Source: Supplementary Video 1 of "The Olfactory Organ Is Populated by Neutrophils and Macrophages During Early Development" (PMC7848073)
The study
The authors examine innate immune cells in and around the olfactory organs of zebrafish larvae, and use copper, known from earlier work to harm fish olfactory tissue, to ask how these cells behave when the tissue is challenged.

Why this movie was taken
It follows neutrophils and olfactory sensory neurons together in one living larva, before and during copper exposure. The fish is a 5 days postfertilization Tg(OMP:RFP);Tg(mpx:GFP) double transgenic, anaesthetised, mounted in agarose and seen from the front in a single panel. Red (OMP:RFP) marks ciliated olfactory sensory neurons of the paired olfactory organs and their axons extending into the olfactory bulb; green (mpx:GFP) marks neutrophils. Arrowheads mark neutrophils the authors call local, meaning associated with the olfactory organ before filming began. CuSO4 (final 10 µM) was added at minute 37. Each frame is a maximum projection through 150 µm (3 µm sections), one per minute for 4 h; minutes are printed upper left. Scale bar 150 µm.

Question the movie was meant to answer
Do the number, position, movement or shape of neutrophils, or the appearance of the red neurons, differ before and after copper is added, and if so when and where?

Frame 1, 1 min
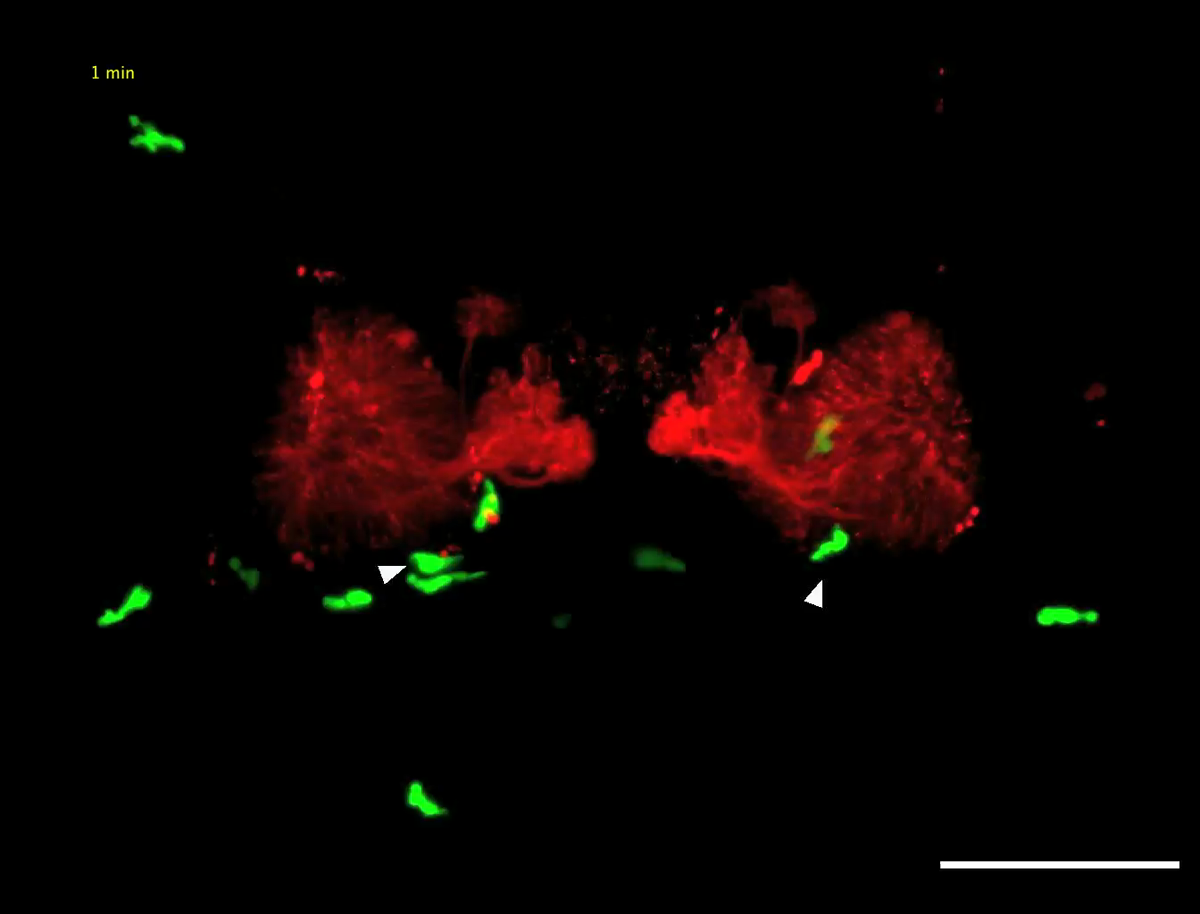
The larva's smell pathway is intact and lightly patrolled by neutrophils, the baseline against which copper will be tested. In each olfactory organ, ciliated sensory neurons send dendrites to the epithelial surface, where their cilia meet the water, and axons directly into the brain. OMP:RFP shows this on both sides: a dense, radially streaked rosette of neurons, an axon bundle leaving it medially, and bright terminal fields in the olfactory bulb, including a separate small glomerulus reached by a thin fascicle. Because these neurons are exposed to the environment, dissolved copper can injure them, and injured epithelium typically releases signals that attract neutrophils.

About a dozen mpx:GFP neutrophils are scattered through the head, with several near the organs' medial and presumably ventral borders, including the arrowheaded local cells. Most are elongated or lobed, a shape suggesting crawling, though one frame cannot show movement. One neutrophil beside an axon bundle overlaps RFP-bright spots, possibly engulfed neuronal debris. Another coincides with the opposite organ, but the projection cannot tell whether it lies inside, in front or behind. Neither organ shows a neutrophil cluster or obvious neuronal loss, so any later gathering can be judged against this sparse, pre-copper distribution.

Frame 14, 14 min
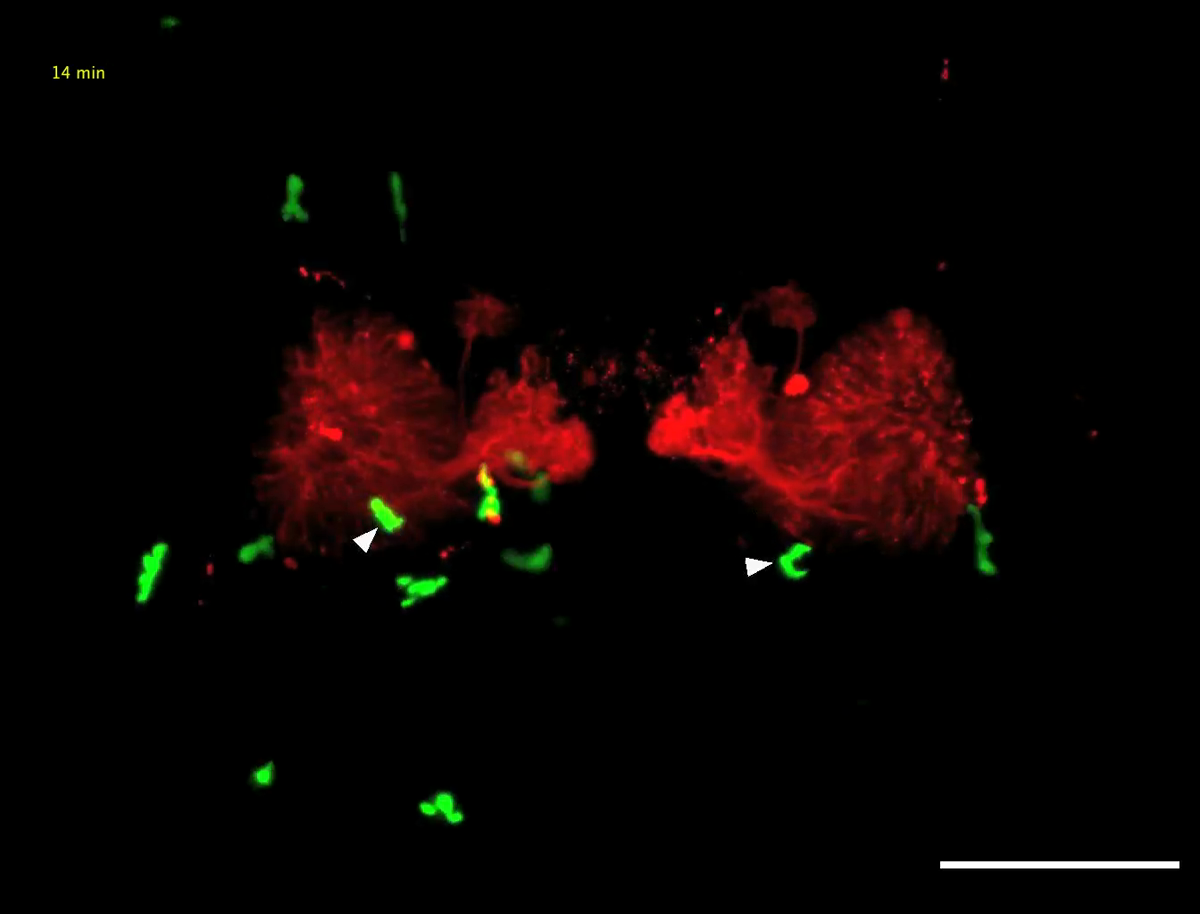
Before copper arrives, neutrophils are already actively patrolling the olfactory organs, so motility alone cannot later be read as a copper response. The arrowheaded cell on one side pushes over the organ's ventral margin, pulls partly back, then advances again, as if probing. Its counterpart changes shape repeatedly but stays close to the opposite ventral border. The neutrophil that overlapped that organ appears to have crossed to its lateral edge, about 120 µm in 13 min, or 9 µm/min if it is the same cell, consistent with ordinary amoeboid crawling. Others enter and leave view without accumulating at either organ.

The neutrophil beside the axon bundle stays put and keeps its overlap with RFP-bright material, which favours sustained contact or engulfed debris, though projection cannot prove uptake. The neuronal rosettes and axon bundles look unchanged, but a few bright RFP bodies shift or round up; these may be shed neuronal material or phagocytes carrying it, suggesting normal turnover.

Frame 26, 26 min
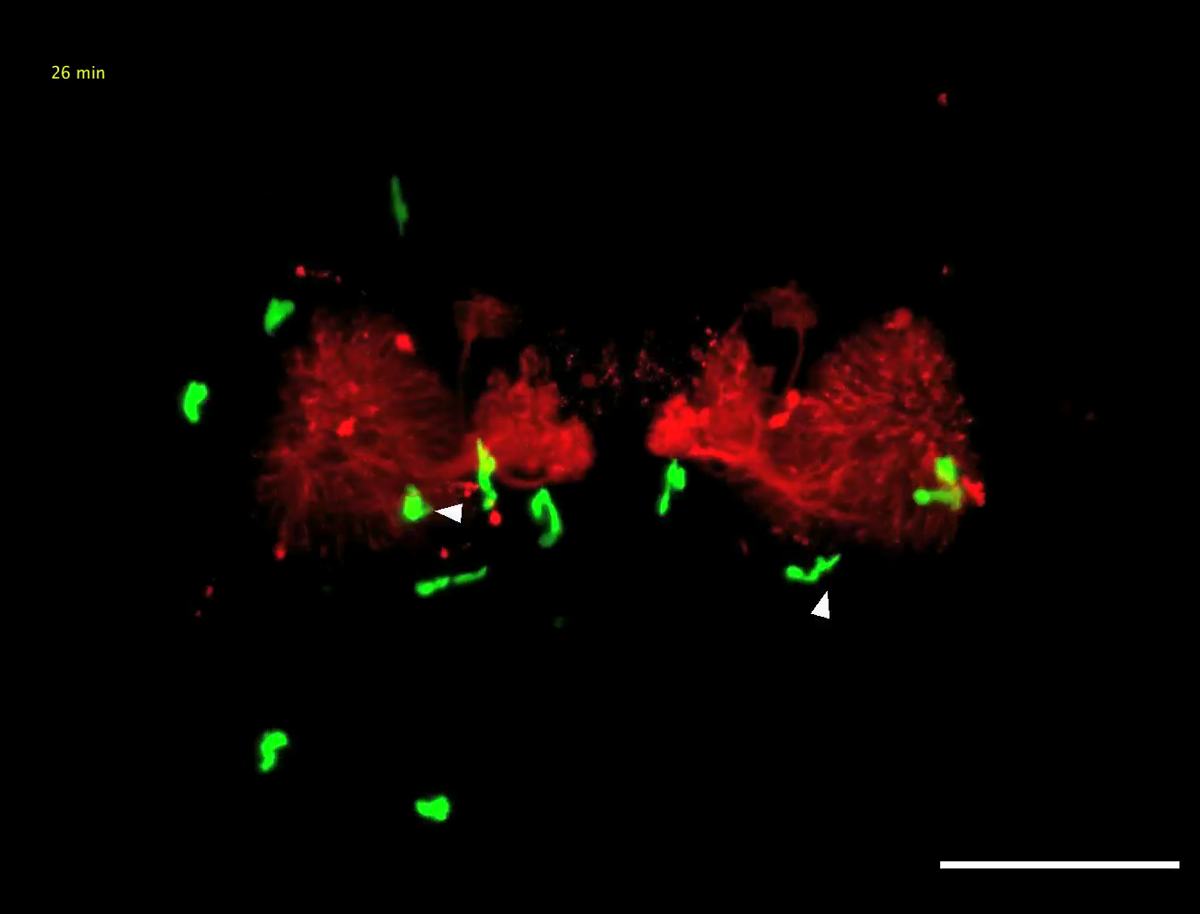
Neutrophils are patrolling the whole nasal region, not just individual organs, and still without copper. One glides across an olfactory bulb, crosses the midline between about 18 and 24 min at roughly 12 µm/min on average and 17 µm/min at its fastest, then turns ventrally beside the opposite bulb, so cells can exchange between the two sides. Another climbs dorsally past the lateral side of one organ at about 9 µm/min on average, with a burst near 19 µm/min between 15 and 18 min. Fast, straight runs therefore need no copper.

At the opposite organ's lateral edge, a second neutrophil joins the first, and by 26 min both overlap the epithelium beside bright RFP bodies. Local debris may attract them, but small transient groupings clearly form without copper. The arrowheaded cells stay local: one rounds up after a short medial shift, while the other stretches out along its ventral border.

The neutrophil at the axon bundle overlaps less RFP, with bright bodies now beside it, which weakens the case for engulfment. Near the opposite bulb, an RFP body elongates and becomes two-lobed, perhaps cargo in an unlabelled phagocyte. The neuronal rosettes look unchanged.

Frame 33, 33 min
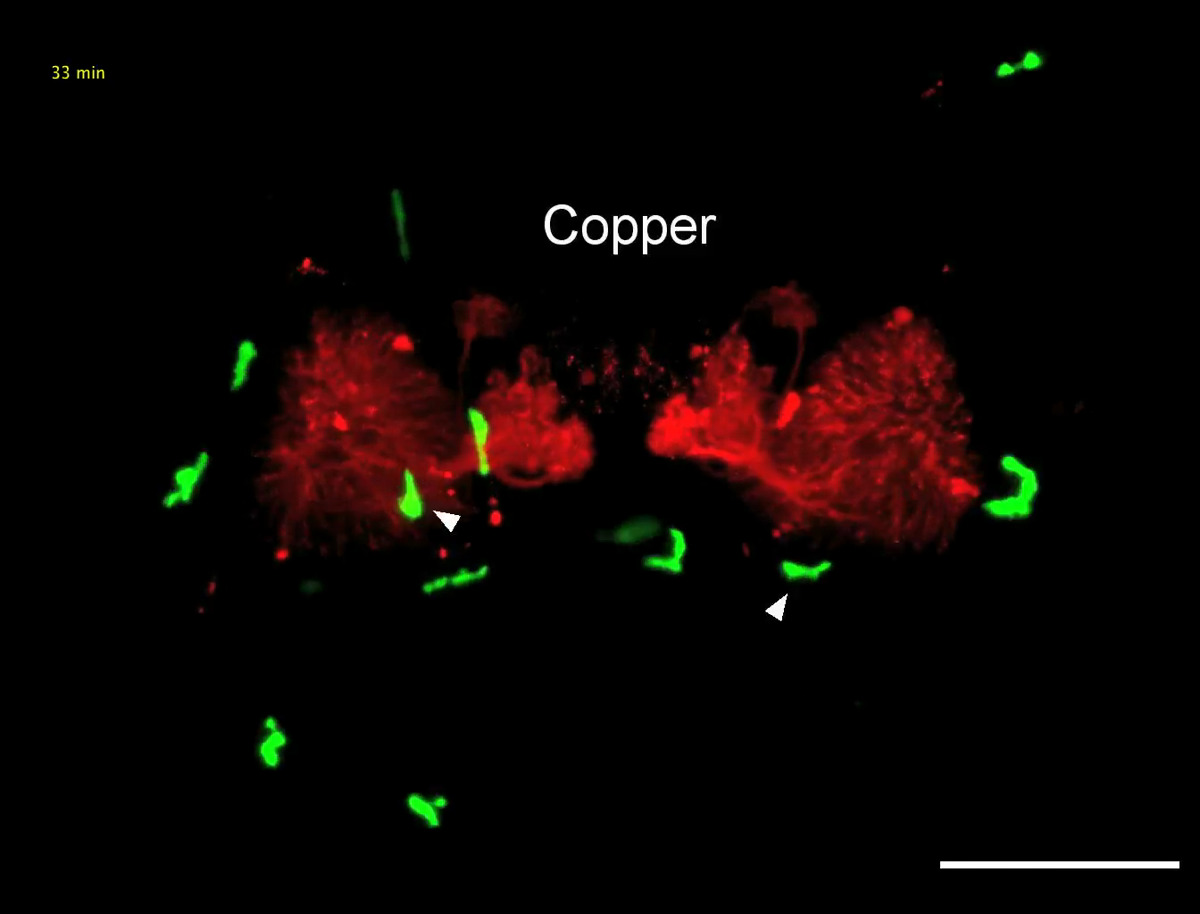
Neutrophils disperse from one organ as readily as they gather there, so the pre-copper grouping was temporary. The two cells at the opposite organ's lateral edge crawl outward between 28 and 31 min, then appear to touch or overlap just outside it by 33 min. The bright RFP bodies stay at the margin, which argues against these neutrophils having carried off much of that debris.

A second cell crosses the midline, stretching and reaching about 13 µm/min between 29 and 31 min; its dimming probably means it moved deeper. Two others track ventrally along the first organ's lateral side. The local cells remain in place: one extends dorsally over its organ and retracts, the other shuffles along its ventral border. The axon-bundle neutrophil slides dorsally, leaving RFP bodies behind, further weakening the engulfment idea.

Neuronal rosettes and axons look unchanged. The copper label appears at 33 min, although addition is stated as minute 37; on either timing, nothing here shows a copper response.

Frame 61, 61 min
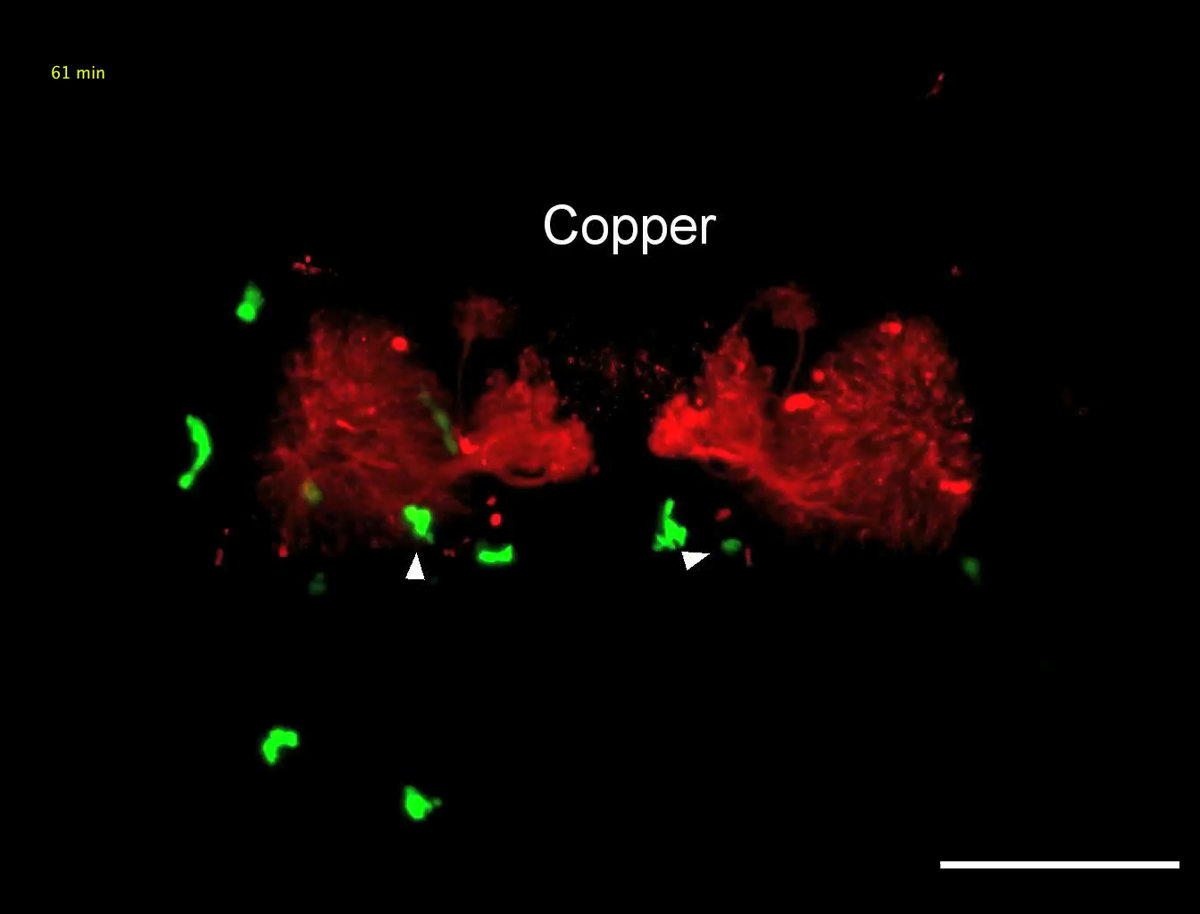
In the first 24 min after the stated copper addition, the neutrophils have not yet mounted a clear recruitment response. Copper probably needs time to diffuse through agarose and injure epithelium before attractants build up. Fewer neutrophils are visible overall, and the lateral pair at the opposite organ, confirmed as two cells when they separate by 42 min, moves ventrally: one crawls outward and is gone by 61 min, while the other dims but stays near the margin.

The local cells round up around 38–47 min, then extend again, as they did before copper. The first stays on its organ's ventromedial margin; its counterpart moves about 35 µm medially after 56 min and dims, probably deepening, toward the neutrophil that had crossed the midline. The axon-bundle cell appears to slide to the first organ's medial border, also dimming. A faint neutrophil newly overlaps that organ ventrolaterally by 61 min, possibly an early arrival, though its depth is uncertain.

Neuronal rosettes and axons persist without obvious loss; bright RFP bodies merely shift or change shape.

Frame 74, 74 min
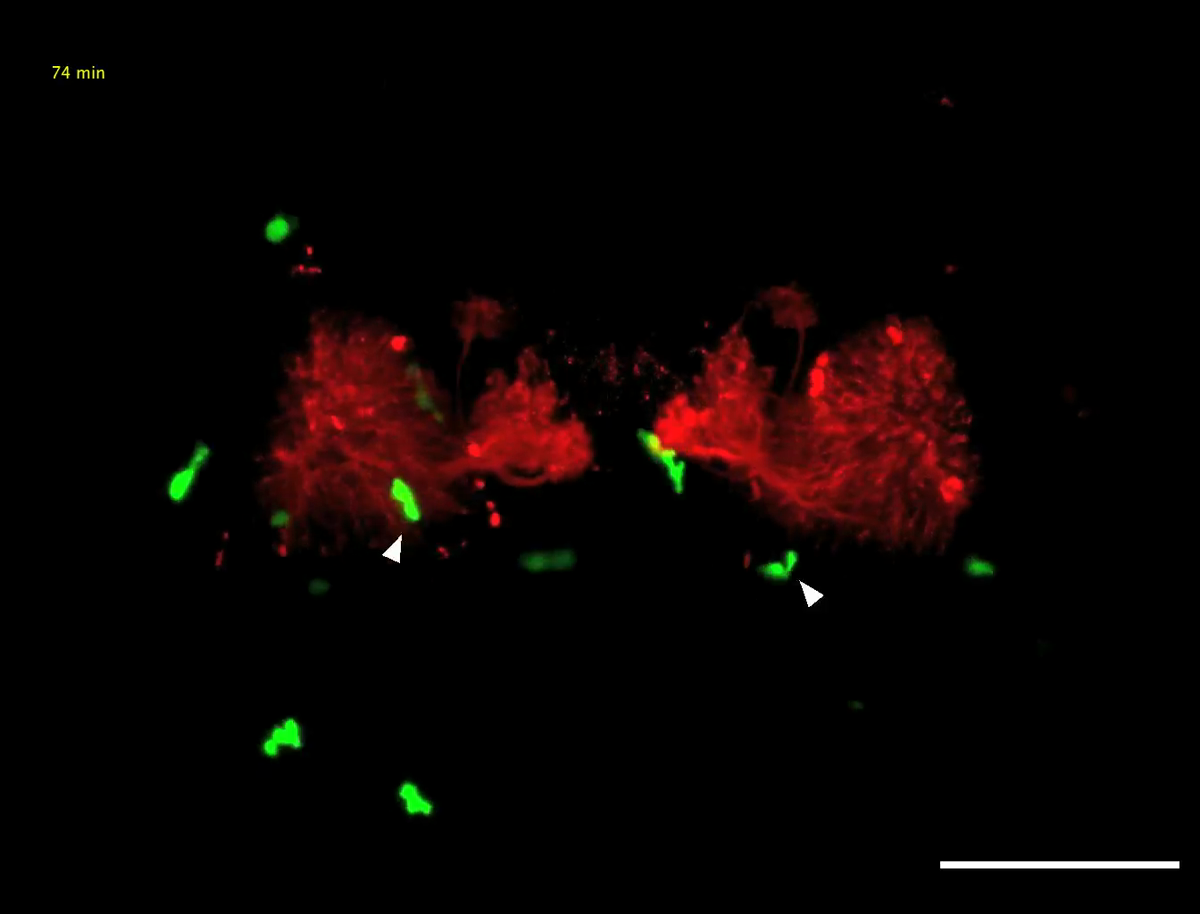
Thirty-seven minutes after copper, neutrophils near the organs are actively repositioning, but they have not converged on the olfactory epithelium. One local cell elongates from about 70 min and advances roughly 15 µm further over its organ's ventromedial margin, which could be early attraction but is within its pre-copper probing range. The opposite local cell closes on its neighbour near the midline by 67 min, then separates and crawls ventrolaterally back beneath its organ at about 7 µm/min. It briefly overlaps an RFP body but leaves it behind, so uptake is unsupported.

That neighbour stretches dorsally and reaches the bulb's ventromedial edge by 72–74 min, overlapping RFP-bright axon terminals in projection. Injured axons could attract it, but neutrophils also crossed the bulbs before copper. The possible early arrival retreats to its organ's ventrolateral margin, weakening that reading, while the dorsolateral cell moves away.

Neuronal rosettes and axons persist; RFP bodies only regroup or round up, so any copper injury remains undetectable here.

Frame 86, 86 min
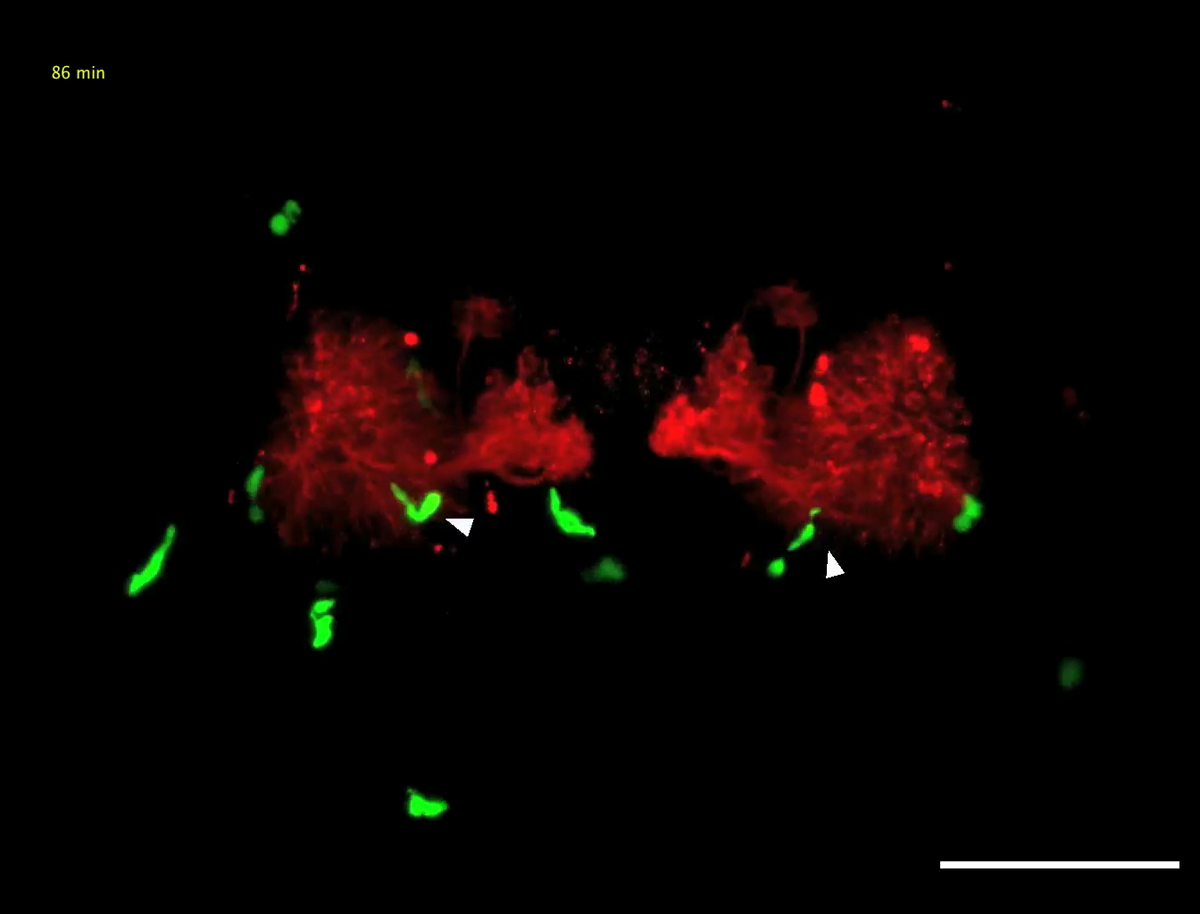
By 49 min after copper, neutrophils are drawing closer to the ventral and lateral borders of both organs, possibly the first sign of attraction. From below the first organ, one climbs dorsally about 70 µm, mostly in a stretched burst between 76 and 80 min, then slows just short of the epithelium. A neutrophil appears at each organ's lateral margin by about 82–84 min, though either could be an earlier cell returning from depth. The opposite local cell extends a thin process dorsally to its organ's ventral edge. Similar small groupings formed before copper, and another neutrophil moves away laterally, so recruitment is not yet established.

The neutrophil on the opposite bulb crosses the midline at roughly 10 µm/min, passes over the other bulb and leaves ventrally, weakening the idea that injured axons attracted it. The first local cell contacts an RFP body around 82–84 min, then separates from it by 86 min, more like probing than uptake. Neuronal rosettes and axons show no clear loss.

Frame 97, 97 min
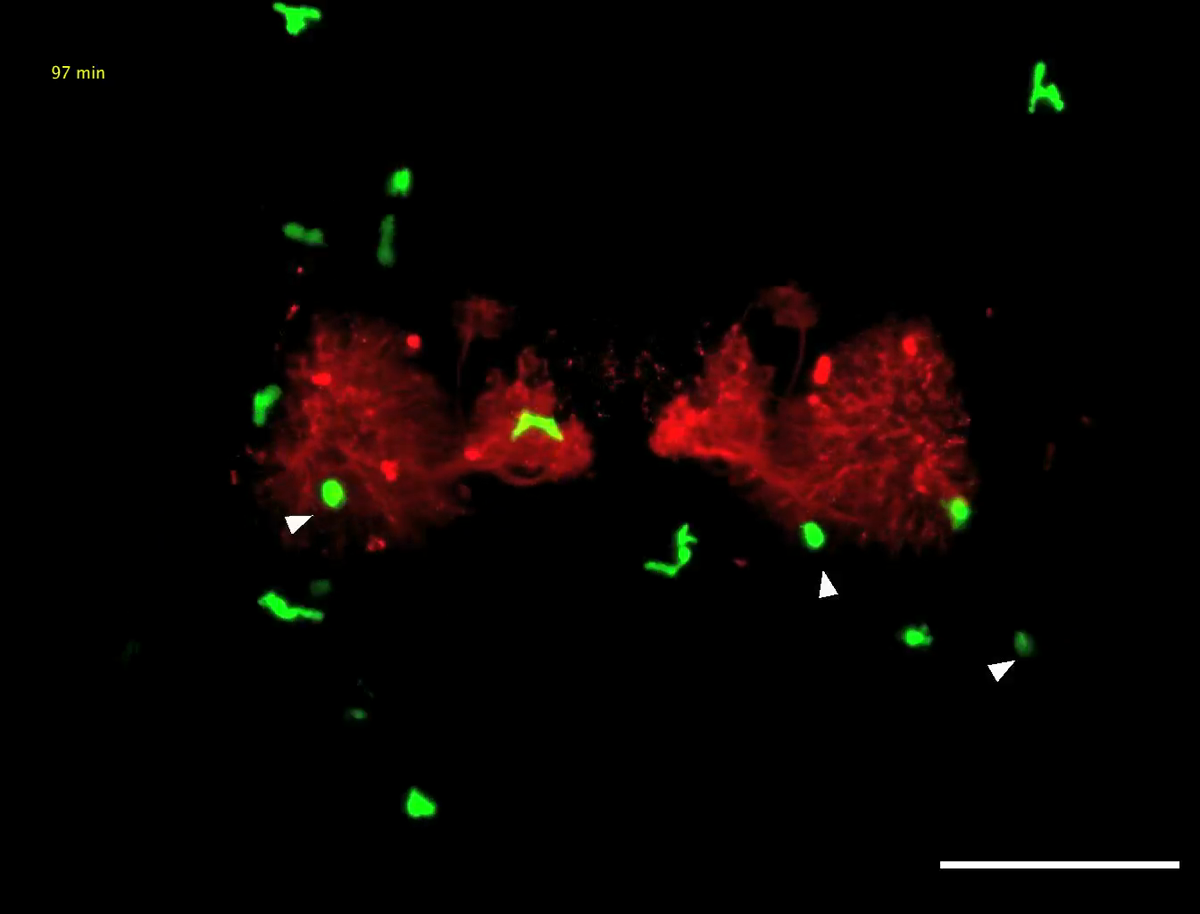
An hour after copper, one resident neutrophil moves onto its organ and stops there, the most suggestive sign of attraction so far, and more neutrophils have come into view: about 17, against 13 before copper and 11 at 61–80 min. The first local cell leaves its ventromedial margin and crosses about 55 µm laterally over the neuronal rosette, reaching nearly 20 µm/min between 91 and 93 min, then rounds up and slows. The opposite local cell only retracts its process by 93 min and stays compact at its organ's ventral edge, as does a third neutrophil at that organ's lateral margin by 97 min. Rounding may mean arrest at injured tissue, but the local cells rounded before copper too, and projection cannot show entry into the epithelium.

The extra cells appear dorsally and beneath the opposite organ, where a faint cell is newly arrowheaded; they may be arrivals or cells rising from depth. Another climbs along the first organ's lateral margin, and one leaves that organ dorsally. A further cell climbs onto the first bulb at about 14 µm/min and remains over the axon terminals.

RFP bodies shift laterally over the first organ and onto its axon bundle without neutrophil overlap, perhaps inside unlabelled phagocytes. Neurons show no clear loss.

